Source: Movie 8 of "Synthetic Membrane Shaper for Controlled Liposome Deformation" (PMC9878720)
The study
The authors make liposomes by letting water-in-oil droplets sink through an oil/water interface into a hyperosmotic solution. DNA nanostars, attached to the membrane by cholesterol-linked oligonucleotides, are used to influence liposome shape. Purified bacterial division proteins are then added to study how they interact with the membrane. There are no living cells.

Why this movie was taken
It is the test of FtsZ, a bacterial division protein, with its membrane anchor ZipA (and GTP, according to the matching figure). The nanostars are on the inner side of the membrane, the arrangement used to make stomatocytes (a vesicle whose inner compartment connects to the outside through a neck), and the proteins are on the opposite, outer side. ZipA binds nickel-carrying lipids through its histidine tag. Left panel: lipid fluorescence (magenta). Right panel: protein fluorescence (cyan; FtsZ was labelled with Alexa Fluor 488) in the same field. Single confocal plane, 1 image per second, 61 frames (about 1 min). No scale bar or clock is printed.

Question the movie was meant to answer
Where is the protein relative to the membrane, and what does the membrane look like when it is present?

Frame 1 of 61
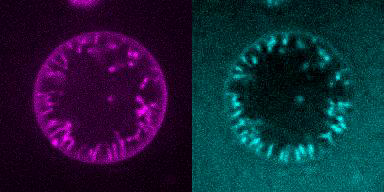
This is a cell-free membrane system: a liposome carrying DNA nanostars on its inner leaflet, with FtsZ and its anchor ZipA supplied from outside. ZipA's histidine tag holds it on nickel lipids, and ZipA recruits FtsZ, a tubulin relative that polymerises with GTP into dynamic, curved filaments. In bacteria those filaments line the cytoplasmic face of the membrane. Hyperosmotic deflation leaves spare membrane, which the nanostars are meant to help shape into a stomatocyte. The test is where FtsZ sits and whether the membrane takes a different form.

The membrane is already strongly remodelled. Instead of one large inner compartment, many short lipid protrusions project inward from a nearly round outer contour, some looking tubular and others loop-like. FtsZ is concentrated in these protrusions and only faint along the outer contour, while the lumen stays dark against FtsZ-rich surroundings, so the bilayer still excludes protein. FtsZ inside inward folds fits invaginations that formed with the outer solution and its protein lining their concave side, the same orientation as in a bacterium. Whether each remains open to the outside is unresolved, and isolated spots deeper in the lumen could be tubes cut in cross-section or detached vesicles. FtsZ probably drives or stabilises the folds, but one frame cannot separate its effect from those of nanostars and deflation.

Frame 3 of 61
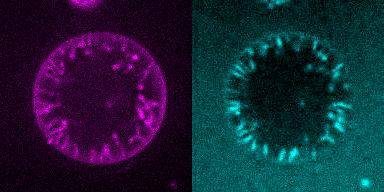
The inward folds are mobile but retain their FtsZ. Over about two seconds, the lipid protrusions around the rim tilt, shift and fade in or out, and FtsZ-rich streaks change with them, so protein and membrane behave as one structure. The outer contour stays nearly round and the folds stay in a band beneath it. They are probably flexible invaginations swaying by thermal motion while their bases stay joined to the outer membrane. Many apparent appearances and losses could simply be tubes crossing the confocal plane, so this is not evidence of growth or retraction.

One forked FtsZ structure at the lower right rim keeps its shape throughout, with a matching lipid fork now visible. It may be a branched tube, or two tubes overlapping. Its persistence suggests a coat that outlasts seconds, although subunits could be turning over unseen; in bacterial Z rings they exchange with a half-time of roughly 10–30 s (PMC2432035). The isolated spot deep in the lumen persists but dims, probably by moving out of focus.

FtsZ also collects outside the liposome: a small body that drifts into view in the outer solution, beyond the lower right, carries faint lipid and very bright FtsZ. It is probably a protein-covered vesicle or a protein–lipid aggregate, so strong FtsZ signal is not confined to inward folds.

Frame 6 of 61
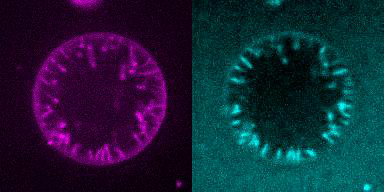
The FtsZ-filled folds keep swinging about their attachments at the outer membrane, and one now shows how deep some reach. Near the top of the liposome, a faint trace sharpens within about a second into a long, straight lipid tube pointing into the lumen, with FtsZ as separate patches along it, including one near its inner end. That is too abrupt to read as growth; the tube probably tilted into the confocal plane. Isolated lumenal spots could likewise be pieces of tubes anchored above or below this plane. The deep spot has lost its visible FtsZ signal, leaving only a faint lipid smear, as expected if it drifted out of focus.

Many FtsZ-rich folds stay short and rod-like as they change angle, which may mean the protein coat stiffens them. The fork at the lower right now looks more like a rod, weakening my earlier case for a persistent branch and favouring overlapping or tilting tubes. The lumen remains dark, so the remodelled bilayer still holds protein out.

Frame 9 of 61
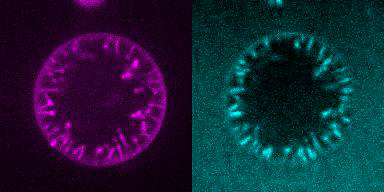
The long tube near the top swings like a rod on a loose joint. It turns from pointing into the lumen, through a diagonal, to lying almost parallel to the outer membrane within about two seconds, then fades. A matching FtsZ streak lies along it when it is sideways, so the protein travels with the membrane. It stays fairly straight, which strengthens the idea of a stiffened tube on a flexible neck, although no neck is visible and a detached tube tumbling near the rim would look similar. Thermal motion is enough to explain the swing; nothing requires GTP-driven movement.

Another slender tube becomes visible from the bottom rim, probably by tilting into focus. FtsZ remains much stronger in the folds than along the outer contour, even though lipid outlines that contour clearly. FtsZ may therefore favour or help create narrow, concave channels, but the contour could also carry less ZipA. The fold band shows no net deepening.

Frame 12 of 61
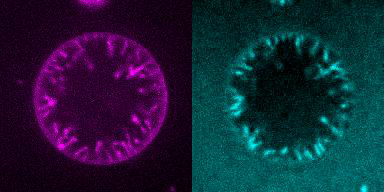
The spots near the lumen increasingly look like parts of anchored tubes. At the lower right, a bright FtsZ spot persists as its surroundings change. A lipid tube running from the rim toward it then comes into view, followed by a thinner FtsZ trail joining the spot to the rim. It is probably the FtsZ-rich inner end of a tube whose shaft tilted into focus, although chance overlap is possible. The knob could be a wider tip holding more protein, or simply the best-focused part.

Near the top, the sideways tube gives way to a small, faint lipid and FtsZ patch, as expected if the same tube turned more end-on. At the upper right, compact folds rearrange into a branched FtsZ-lined figure within about a second, more likely crossing tubes than new branching. The FtsZ-rich fold band neither deepens nor clears, so the membrane is fluctuating around a remodelled shape, with no visible progress toward division or one large stomatocyte cavity.

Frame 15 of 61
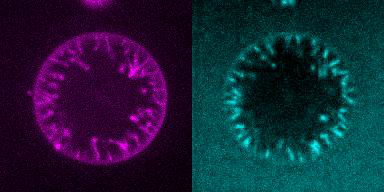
The FtsZ-lined tubes keep pivoting within the same band, but their coats now look less uniform than the membrane beneath them. At the bottom rim, a slender lipid tube with a bright inner tip stays visible for about two seconds and bends slightly, while FtsZ is bright toward its base and only faint near the tip. At the upper left, another long lipid tube carries a small FtsZ spot close to its inner end and little along its shaft. FtsZ may therefore cover tubes in patches, leaving thinly coated stretches more flexible, although tilt out of focus or motion between the two channels could produce the same mismatch. This tempers my idea of uniformly stiffened rods.

The lower-right FtsZ knob stays nearly in place after its trail fades, so it could be a stable wider tip or a separate vesicle. An FtsZ-lined loop nearby lasts about a second before breaking into patches, more likely tubes crossing than a closing ring.

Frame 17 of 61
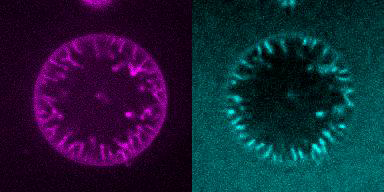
An FtsZ-bearing piece of membrane returns to view in mid-lumen, far from the rim. A faint, slightly elongated lipid patch with a weak FtsZ signal appears there within about a second. The deep spot seen at the start, which faded by about 5 s, lay in nearly the same place, and a very faint lipid smear has flickered there since, so this is probably the same object coming back into focus rather than new assembly. It may be a detached vesicle or tube fragment, or the tip of a long tube anchored above or below. A detached piece could have kept FtsZ from the outer solution when it pinched off, but no pinching is seen.

The lower-right knob is briefly joined to the rim folds by a curved lipid and FtsZ trail, then stands alone again. That renewed link favours an anchored tube with an FtsZ-rich tip over a free vesicle. At the bottom, paired FtsZ streaks lie along paired lipid lines where the slender tube stood, either neighbouring tubes or opposite walls of a wider fold. The fold band itself does not deepen.

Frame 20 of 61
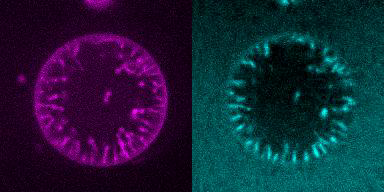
The FtsZ-bearing piece in the middle of the lumen now behaves like a small rod turning in place. Over about three seconds its faint, slanted lipid patch sharpens into a short two-lobed body and swings through upright to lean slightly the other way, with FtsZ turning alongside it. Its position shifts only slightly, and no link to the rim is visible. Thermal tumbling of a detached tubule or vesicle pair would explain this, but so would the wobbling tip of a long tube anchored above or below the plane.

The lower-right knob gains its clearest connection yet: a straight lipid shaft reaches it from the rim, while FtsZ is bright in the knob and much weaker along part of the shaft. That strengthens the case for an anchored tube with an FtsZ-rich, probably wider tip, and for a patchy coat.

At the top, inward folds thin out in this plane while FtsZ streaks remain near the contour, probably because tubes tilted away or lay flat; true retraction is not shown.

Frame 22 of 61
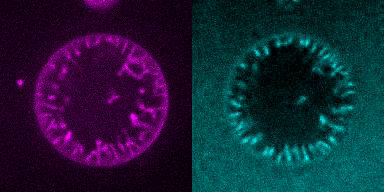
The sparse top of the liposome regains its fringe of FtsZ-filled folds within two seconds: short lipid protrusions stand there again, each with a matching FtsZ streak. That quick return supports tilting out of plane over retraction, though regrowth is not strictly excluded.

At the upper right, lipid resolves into a loop with a tail pointing into the lumen, and FtsZ partly traces it. The loop's centre is dark for FtsZ, unlike the protein-rich outer solution, so it is probably lumen framed by crossing or curved tubes rather than a wide pocket open to the outside.

The FtsZ-bearing rod in mid-lumen turns to a diagonal within a second and then holds it, still without a visible tether. The lower-right knob shifts only slightly, yet its link to the rim changes from a straight sideways shaft to one slanting along the rim. A rigid rod pivoting at its base would move its tip most, so this shaft is either flexible or different tubes are passing behind the knob.

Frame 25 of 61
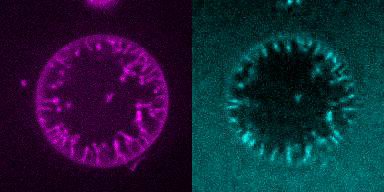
The lower-right FtsZ knob now looks like part of a tube. After staying compact for a second, it becomes an upright lipid rod with FtsZ along it, and a curved lipid trail then runs from its lower end to the rim. The earlier knob was probably this tube seen more nearly end-on, which weakens my suggestion of a wider, protein-rich tip. The curve also favours a flexible shaft.

The mid-lumen piece bends as well as turns: its lipid briefly forms an inverted V, with FtsZ in a similar shape, before becoming a short slanted rod again. It could be a flexible tubule or two linked pieces, so a stiff rod no longer fits well. At the upper right, the loop opens into a fork within a second, supporting crossing or curved tubes.

Two lipid structures in the outer solution differ in their FtsZ. A thin strand just outside the lower-right contour carries a weak FtsZ trace, and could be a drifting fragment or an outward tube. A lipid body drifting beyond the left contour is as bright in lipid as the folds yet shows no FtsZ, so the protein signal is not lipid leaking into its channel, and some membrane here binds little or no FtsZ, perhaps for lack of ZipA. The inward folds remain FtsZ-rich, with no net deepening.

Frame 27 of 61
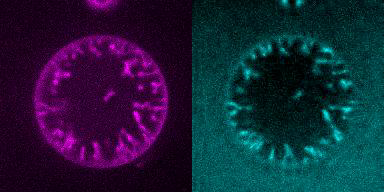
The tube at the lower right straightens, giving the best view yet of a single anchored fold. Its inner rod stays upright for a second above a bent lower part, then rod and trail line up as one slanting lipid shaft from a bright inner end to the rim. FtsZ follows the whole line, strong at the inner end and near the rim but thinner between. A bend that relaxes within a second fits a flexible tube moved by thermal motion, perhaps bending most where the coat is thin, although a sloping middle stretch would also look dim.

The mid-lumen piece has likewise lost its bend: it lies as a short diagonal rod, with FtsZ dimming and then returning along it, still without a visible tether. At the left rim, separate lipid spots join into a line within a second, then blur as FtsZ forms a fork, probably neighbouring tubes overlapping. The strand outside the contour nearly vanishes, so it drifted or tilted away. The fold band is no deeper.

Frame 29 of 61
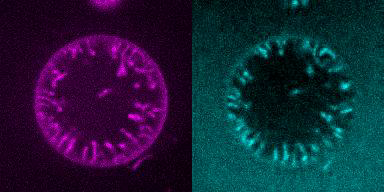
FtsZ signal in the folds is weakening although the membrane is not. Averaged over the last several seconds, it is about a fifth lower than in the first ten seconds, while lipid in the same folds and FtsZ in the surrounding solution have hardly changed. Either bleached FtsZ in the folds is replaced too slowly, or some has left; the images cannot separate these.

The strand beyond the lower-right contour returns within a second as one or two thin lipid lines, now with a clear FtsZ streak along it. It could be a loose tubule or an outward tube. If FtsZ coats its outer face, binding does not require a concave channel, although the inward folds still hold most of the protein.

The lower-right tube bends again: its inner rod swings sideways while the lower trail keeps its slant, and the visible link between them fades. FtsZ splits into matching patches, as expected if a flexible middle stretch bent or left focus. At the upper right, a lipid stalk now joins the rim to a broad inner knob, with FtsZ clear in the knob and weak along the stalk. This could be a wider tip or a tube seen partly end-on. The mid-lumen rod steepens and then flattens, still untethered, and the fold band is no deeper.

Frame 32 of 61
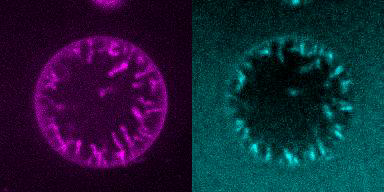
The broad knob at the upper right turns out to be another tube. Over three seconds its lipid passes through a two-lobed shape and draws out into a slanting rod, so it was probably seen partly end-on before, which weakens my wider-tip reading. FtsZ follows the rod but is stronger toward the rim and weak at the inner end, where lipid is still clear; that again suggests a patchy coat, unless the inner end moved between channels.

The mid-lumen piece shrinks to a round spot for two seconds, then regains a faint tail, as expected from a short tubule turning toward the optical axis. At the left rim, a long, thin FtsZ-bearing tube comes into view and then leaves only a faint inner spot, probably by tilting out of focus.

The strand outside the lower-right contour shortens to a bright patch with FtsZ, then disappears, so it was mobile, whether loose or tethered. The fold band is no deeper.

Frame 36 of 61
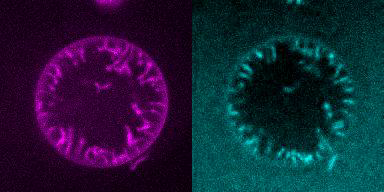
The untethered mid-lumen piece is a flexible tubule, longer than its earlier spot-like views suggested. Within two seconds it goes from a spot with a faint tail to a straight diagonal rod, then shortens and bends into a shallow V, with FtsZ tracing a similar curve. Tumbling and bending by thermal motion would explain this, so an FtsZ-bearing tube need not be rigid.

At the left rim, a lipid shaft joins the faint inner spot to the rim, fades and returns before both disappear, supporting an anchored tube tilting through focus. The upper-right rod gives way to a fork, an arch and then a crowded patch, probably overlapping tubes; FtsZ there is weak and broken despite clear lipid, as a patchy coat would be.

The strand outside the lower-right contour returns in the same place and ends as a distinct line with strong FtsZ. Its repeated return favours a tethered tube over drifting debris, and FtsZ enrichment there again shows that association is not limited to inward folds. The fold band is no deeper.

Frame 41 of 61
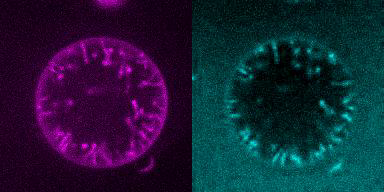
The FtsZ-bearing folds keep fluctuating without progressing to a new shape. The mid-lumen tubule goes from a V to a short diagonal rod within a second, then blurs to a faint lipid smear with little FtsZ, probably by leaving the focal plane rather than coming apart. At the left rim, a lipid spot appears deep in the lumen, is briefly joined to the rim by a faint shaft, then stands alone and dims, as expected if an anchored tube tilted through focus.

The long-followed tube at the right rim swings from diagonal to upright and back, with FtsZ following it and strongest at its inner end. Near the top, another tube carries FtsZ along most of its length, so coating seems to vary between tubes.

The outer strand bends into a crescent and moves farther from the contour, still FtsZ-rich. It is flexible, but the widening gap weakens my case for a tether. The fold band is no deeper.

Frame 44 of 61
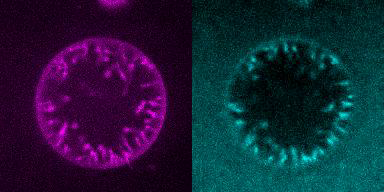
The folds still fluctuate around a settled shape, with FtsZ filling a dense row of short lipid protrusions along the bottom rim and no net deepening. At the left rim, a deep lipid spot joins a beaded line reaching the rim, then stands apart again within a second. FtsZ stays strong near the rim and weak toward the inner end. The beads may be a tube undulating through focus or mild pearling of a thinly coated stretch; one brief view cannot decide.

The long-followed tube at the right rim goes from upright to bent, lies nearly level with its base toward the rim, then shortens and slants, with FtsZ shrinking to a patch at its inner end, as expected of a flexible tube tilting. The mid-lumen tubule nearly vanishes in both channels.

The outer strand straightens from a crescent to a rod, then fades with its FtsZ. A faint lipid line reaches the contour near it, partly restoring the case for a tether, though it could be chance overlap.

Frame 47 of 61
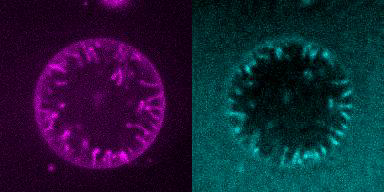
The folds keep their settled form, while one tube shows how unevenly FtsZ can coat membrane. At the lower right, crowded folds give way to straight slanting lipid rods, and a second later one is a long curved tube joined to the rim. FtsZ marks its rim end, but its inner stretch carries little visible FtsZ although lipid is clear, which supports a patchy coat; motion between the two channels remains possible. If the inner stretch is truly bare, a tube can keep its shape without dense local FtsZ.

The mid-lumen tubule returns within a second as a lipid spot with weak FtsZ, then blurs into a smear, so its near disappearance was a loss of focus rather than disassembly. At the left rim, a shaft again joins the deep lipid spot to the rim for a moment, strengthening the anchored-tube reading. A small lipid body also appears outside the lower-left contour with weak FtsZ, probably a drifting vesicle. The fold band is no deeper.

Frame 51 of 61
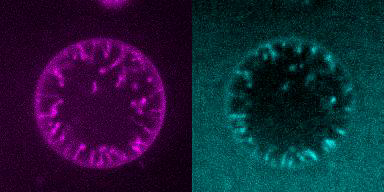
FtsZ coats these tubes unevenly, and the best evidence so far comes from the lower right. The long tube there straightens from its curve over a second, and its inner stretch again shows lipid with little or no visible FtsZ, before it fades from focus. Seeing this twice makes motion between channels a weaker explanation for the bare-looking stretch. However, FtsZ signal in the folds has by now fallen by roughly a quarter to a third since the start, while lipid in them has not, so a thin coat may simply have become too faint to see.

Near the top, a slanting lipid segment lengthens over about two seconds into a curved tube running from the rim to a spot deeper in the lumen. FtsZ appears as patches near its inner end and little along the shaft, so thinly coated stretches are not confined to tips. The tube probably tilted into focus and may only overlap the spot, which was visible earlier. At the right rim, FtsZ is bright in one lipid knob but weak in its neighbours.

The mid-lumen tubule sharpens from smear to spot to upright rod, still untethered. The outer lower-left body drifts away and dims, supporting a free vesicle. The fold band is no deeper.

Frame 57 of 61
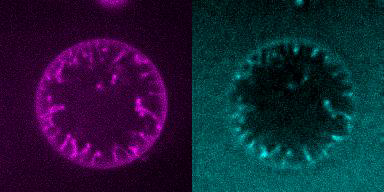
The best-followed fold at the right rim now shows FtsZ along nearly its whole visible length. Its lipid goes from a cluster to a two-lobed body, gathers into a thick upright rod, and within a second is joined to the rim by a slanting shaft. FtsZ traces the same kinked line from inner end to rim. That strengthens the anchored, flexible tube reading and suggests that some thin-looking coats were partly tilt, though coating may still differ between tubes.

Near the top, the curved tube straightens and separates from the deep spot, which a second later lines up beneath a different, upright tube. My earlier tube-to-spot link was therefore probably overlap.

The mid-lumen tubule goes from upright to a faint sideways streak, with matching FtsZ, then to a spot, as tumbling would produce. The outer strand briefly reappears, bent and apparently touching the contour, favouring a tether. The fold band is no deeper.

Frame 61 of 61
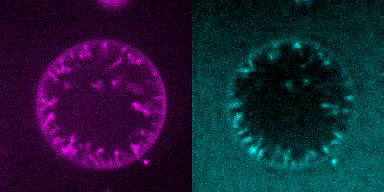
The fold membrane ends the minute much as it began, but with less FtsZ signal on it. Fold FtsZ is about a third lower than at the start, and the mid-lumen tubule shows a similar drop relative to its own lipid, while lipid in the folds is unchanged. FtsZ in the outer solution has barely fallen, and along the top of the contour, where it is easiest to separate, it holds steady. Membrane facing the bulk solution is probably resupplied with fresh FtsZ, whereas protein inside folds is replaced slowly or is leaving; bleaching and true loss cannot be told apart.

Beyond the lower-right contour, a faint lipid spot appears touching the rim and within a second is compact, bright and FtsZ-rich, but separated from the contour by a dimmer gap. It could be the outer strand seen end-on or a passing vesicle; no clear tether is visible.

The long-followed right-rim tube swings from upright to slanting over about two seconds, and its FtsZ turns with it, then breaks into separate streaks. Near the top, a lipid tube lengthens to almost meet the deep spot, then separates; FtsZ is weak along it. The mid-lumen tubule opens from a spot into a bent shape, still untethered. There is no net deepening or visible division. The folds were there from the start, so whether FtsZ made them or stabilises them, and whether GTP matters, needs controls.

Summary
ZipA's histidine tag anchors it to nickel lipids on the outer leaflet, where it recruits FtsZ from solution. Nanostars act on the inner leaflet, and hyperosmotic deflation supplies spare membrane. The liposome was already remodelled at 0 s: FtsZ-rich tubes and folds projected inward, about a quarter of the radius deep, from a nearly round contour around a dark, FtsZ-excluding lumen. From 0 to 60 s the folds swung, bent and crossed the focal plane; their pattern lost most of its resemblance to itself within about 3 s and all of it by 10 s, equally in lipid and FtsZ. A right-rim tube repeatedly straightened and bent, clearly from about 24 s. A mid-lumen tubule, clear from about 16 s and probably the spot seen there at 0–2 s, turned and flexed without a visible tether. A flexible FtsZ-bearing strand showed intermittently outside the contour from about 23 s. Thermal motion is probably enough to explain these movements. FtsZ signal in the folds fell by about a third over the minute while their lipid did not. The fold band did not deepen, and no division or single large stomatocyte cavity appeared.

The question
The movie answers the localisation part fairly clearly and the causal part only partly. FtsZ follows the inward lipid folds, forms a fainter ring along the outer contour, remains in the surrounding solution and is excluded from the lumen (frames 1, 15, 27, 41 and 61). With FtsZ present, the membrane forms a fringe of mobile, flexible, mostly inward tubes beneath a round contour (frame 27 gives a clear anchored example). This fits outer-side protein lining invaginations, although their openings are not resolved. ZipA itself is not visible. Two of the study's stomatocyte movies, one of lipid alone and one with the protein DynA, show one smooth inner compartment and no such fringe, but they are not matched controls. In other work, FtsZ on the outside of ZipA-decorated, deflated vesicles caused inward deformations that ZipA alone did not (PMC8175707), yet deflation can produce inward tubes without protein when the membrane has suitable spontaneous curvature (PMC6081385). Because the folds precede this recording, it cannot tell whether FtsZ made them, stabilises them or merely collects there, or whether GTP matters.

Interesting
Fold FtsZ fades by about a third, while FtsZ in solution falls only about 5% and the ring along the top of the contour holds steady. I am confident of the difference, less so of its cause: slow replacement of bleached FtsZ inside narrow folds, or net loss from them. Bleaching single folds, and repeating at lower light dose, would separate these.

FtsZ coats appear patchy. Some tubes show lipid with little FtsZ along part of their length (frames 47 and 51), and FtsZ per lipid generally drops toward the inner ends. Confidence is moderate, since the fading signal, tilt, glow from the outer solution and delay between channels could contribute. Simultaneous two-colour volume imaging with labelled ZipA would test this.

FtsZ also marks some membrane outside the liposome, including a small drifting body (frame 3) and the strand (frame 41), but not a lipid-bright body passing the left side (frame 22). That absence rules out simple lipid bleed-through. If FtsZ coats the outer face of the strand, binding does not require a concave channel. I am confident of the association, but not of the tether or topology. Super-resolution imaging and binding to pulled tubes of either curvature would help.

The mid-lumen tubule shows FtsZ without a visible rim connection (frames 27 and 61). It may have pinched off with FtsZ inside, or belong to a tube anchored above or below. Confidence in detachment is low. Fast three-dimensional imaging, or an external dye added later to see whether it enters, could distinguish these.

